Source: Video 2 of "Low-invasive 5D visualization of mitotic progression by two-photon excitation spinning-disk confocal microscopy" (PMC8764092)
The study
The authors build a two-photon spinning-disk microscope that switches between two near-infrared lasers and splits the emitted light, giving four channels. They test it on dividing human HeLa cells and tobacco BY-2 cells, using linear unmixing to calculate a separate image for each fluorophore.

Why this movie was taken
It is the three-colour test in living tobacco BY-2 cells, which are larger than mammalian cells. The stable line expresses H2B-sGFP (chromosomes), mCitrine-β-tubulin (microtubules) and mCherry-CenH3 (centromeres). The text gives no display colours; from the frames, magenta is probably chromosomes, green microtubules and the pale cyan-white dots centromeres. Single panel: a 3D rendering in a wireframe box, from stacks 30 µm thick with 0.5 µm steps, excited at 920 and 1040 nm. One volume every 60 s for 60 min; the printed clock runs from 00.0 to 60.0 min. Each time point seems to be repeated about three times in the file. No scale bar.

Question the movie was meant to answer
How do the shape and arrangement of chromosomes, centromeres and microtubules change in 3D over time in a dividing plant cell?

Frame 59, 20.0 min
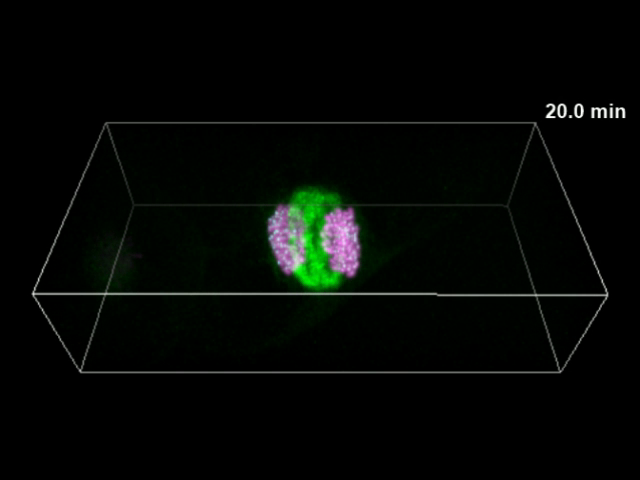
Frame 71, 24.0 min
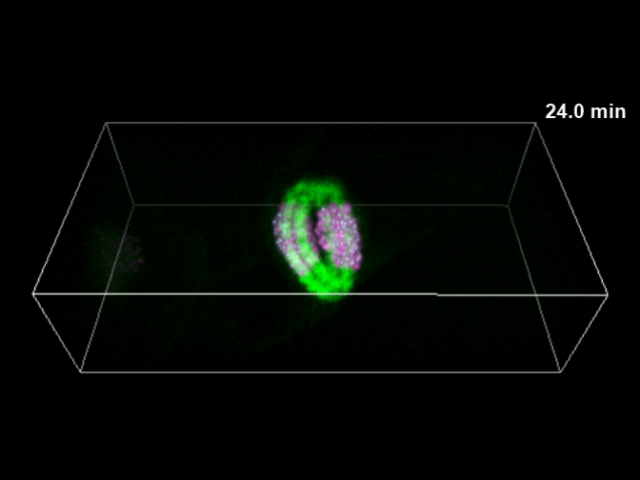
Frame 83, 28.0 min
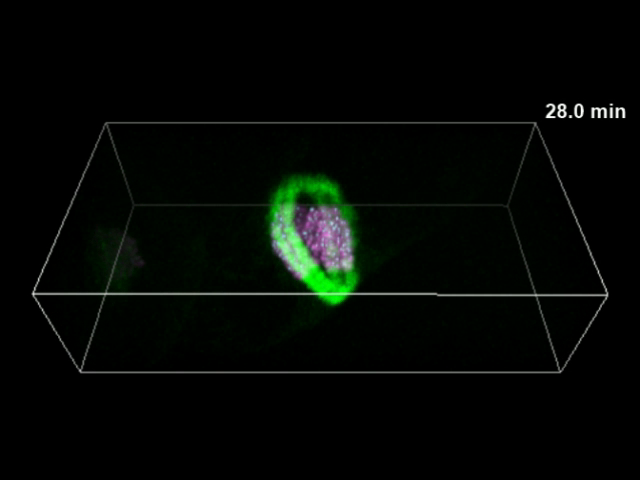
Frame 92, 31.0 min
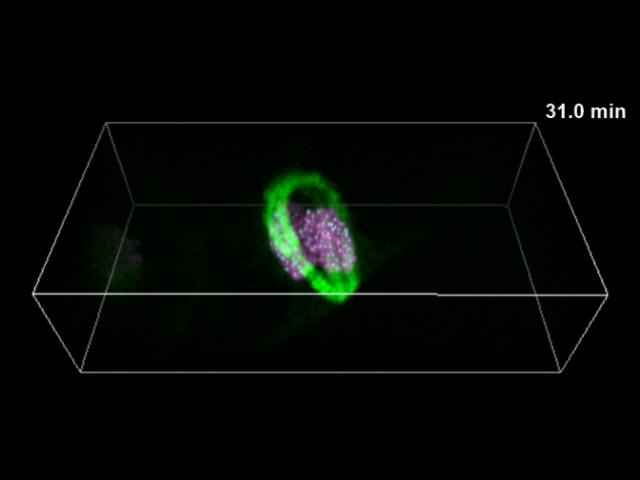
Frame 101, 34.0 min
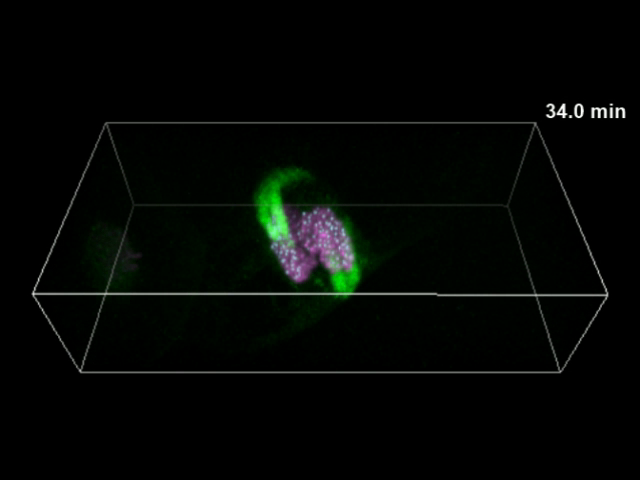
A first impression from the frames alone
The rotation may bring the division plane to a right angle with a visible cell margin, and the arc nearest that margin is lost before the opposite arc. The frames show the ring and both sets rotating together from about 18 to 31 min. The ring then settles at an oblique angle. The late network (48-60 min) ends along a straight oblique margin beyond the second set, faintly visible earlier. By eye, the settled ring axis lies close to perpendicular to this margin, whereas the early, nearly upright plate does not. The arc on the margin side fades by 38-41 min, while the opposite arc lasts until about 48-50 min. Other BY-2 cells are known to correct tilted spindles during cytokinesis. My inference is that the rotation aligns the plate with a wall-related cue, and that the plate then contacts this near wall before the far one. This links the rotation and the uneven finish through one geometry, which the notes treat separately.

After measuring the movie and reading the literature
Tilted plant division plane squares up to wall
In one tobacco cell the ring that builds the new wall appears to swing by about 35 degrees until it stands nearly square to a visible cell edge, and most of its rim beside that edge then fades a few minutes before the rim directly opposite.

What is missing comes first. No wall, membrane or cell-plate marker is present, the raw stacks were not available, and no calls were left for more tests. The swing is seen in 1 of 2 tobacco cells; the order of loss can be tested in one cell only.

A plant cell builds its new wall outwards with a ring of microtubules, the phragmoplast. The reader proposed that this ring swings until square to a visible cell edge, and that the part nearest the edge is lost first. Both hold in part.

The box outline never moves, so the camera did not turn. Fitting the ring as a circle in the calibrated view gives two mirror answers. The paper's side view favours the upright ring in 4 of 4 fits by its long axis and 3 of 4 by its shape; one went against. On that answer the ring's axis goes from about -10 degrees at 22 min to -46 by 28 min, with the start poorly fitted. The cell edge keeps its slope and runs at -43 degrees, so the settled ring is nearly square to it in the focal plane. From the side the angle is about 72 degrees by eye, up from about 54.

The claim that ring and daughter sets turn together is not supported: their joining line moves back near 30 min and turns most later.

Near rim faded before the directly opposite rim in 3 of 4 measurable pairs, by 2 to 8 min, with one tie. The far rim also travelled further, beyond 25 µm against 16-18 µm. However, two far-half sectors faded before the near ones at 0 and 30 degrees. By 30 min the ring fills the stack, and Fig. 3C shows it cut flat, so clipping shapes part of this order. The cleanest pair, at mid-depth, differs by only 3 min.

These findings fit an off-centre ring that meets its near side first. Contact, the identity of the edge as mother wall, and a wall cue driving the turn are all inferred.

The other tobacco cell held its plate within 101-115 degrees and ended at 22 min; whether it began tilted is unknown.

The passages I read in the paper do not mention this; Fig. 3C shows the angle change without comment. Correction of tilted plates in this cell line was described in 2005 (PMC1087477). What is left as new is one more example with a 3D estimate, paired with an uneven finish. I judge it a new case of a known kind.

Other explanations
1. Camera or whole-cell rotation: against it, static wireframe and unchanged edge slope. About 3%.
2. Clipping by the 30 µm stack shapes the order: for it, flat cuts and early loss of the depth-facing sectors; against it, the mid-depth pair 0/180 still differs, though only by 3 min. About 20% for the order.
3. Turn out of the focal plane (mirror solution): fits the movie alone equally well and wins one of four aspect comparisons; loses all four on long axis. About 12%.
4. Passive turning of an eccentric plate, by first contact or flow, rather than by a division site: not excluded. About 20%.
5. Bleaching or depth loss: unlikely, since the far rim stays bright while the near rim fades. About 3%.
6. The ring is not a flat circle, so part of the fitted turn is change of shape: not tested; the raw ring in Fig. 3A is pointed at its lower end. About 12%.

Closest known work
Nearest: PMC1087477 (opened by keyword). Tobacco BY-2; cytokinesis often begins with tilted spindles, tilt is corrected during cytokinesis, plates anchor at sites perpendicular to the cell axis; microtubules from the former poles proposed as sensor. Same: cell type, turn, end state. Left as new: only a 3D estimate of the turn in one more cell and its pairing with an uneven loss of the ring.
PMC4171706 (opened by keyword): myosin VIII and actin guide the phragmoplast to the cortical division site in moss and BY-2; no matching arc-order result in the passages seen.
PMC4410512 (opened by keyword): review; actin disruption gives oblique plates.
PMC2490694 (opened): no match to one-sided or tilt terms.
PMC9614452, PMC10291019, PMC11234383: search results only.
From memory, not opened: Cutler and Ehrhardt 2002, polarised cytokinesis in vacuolate Arabidopsis cells.

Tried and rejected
Fig. 3C read as a top view: wrong ring size and angle, replaced by a side view. Whole-green principal axis after 31 min: biased by missing arcs. Chromosome-set clustering before 7 min: splits one plate top/bottom. Margin detection in Video 3: returned the wireframe line. My first report called the near radius static at 24-28 min, said both lateral arcs lie at mid-depth, and left out the aspect run that went against the upright branch; all three are corrected here.

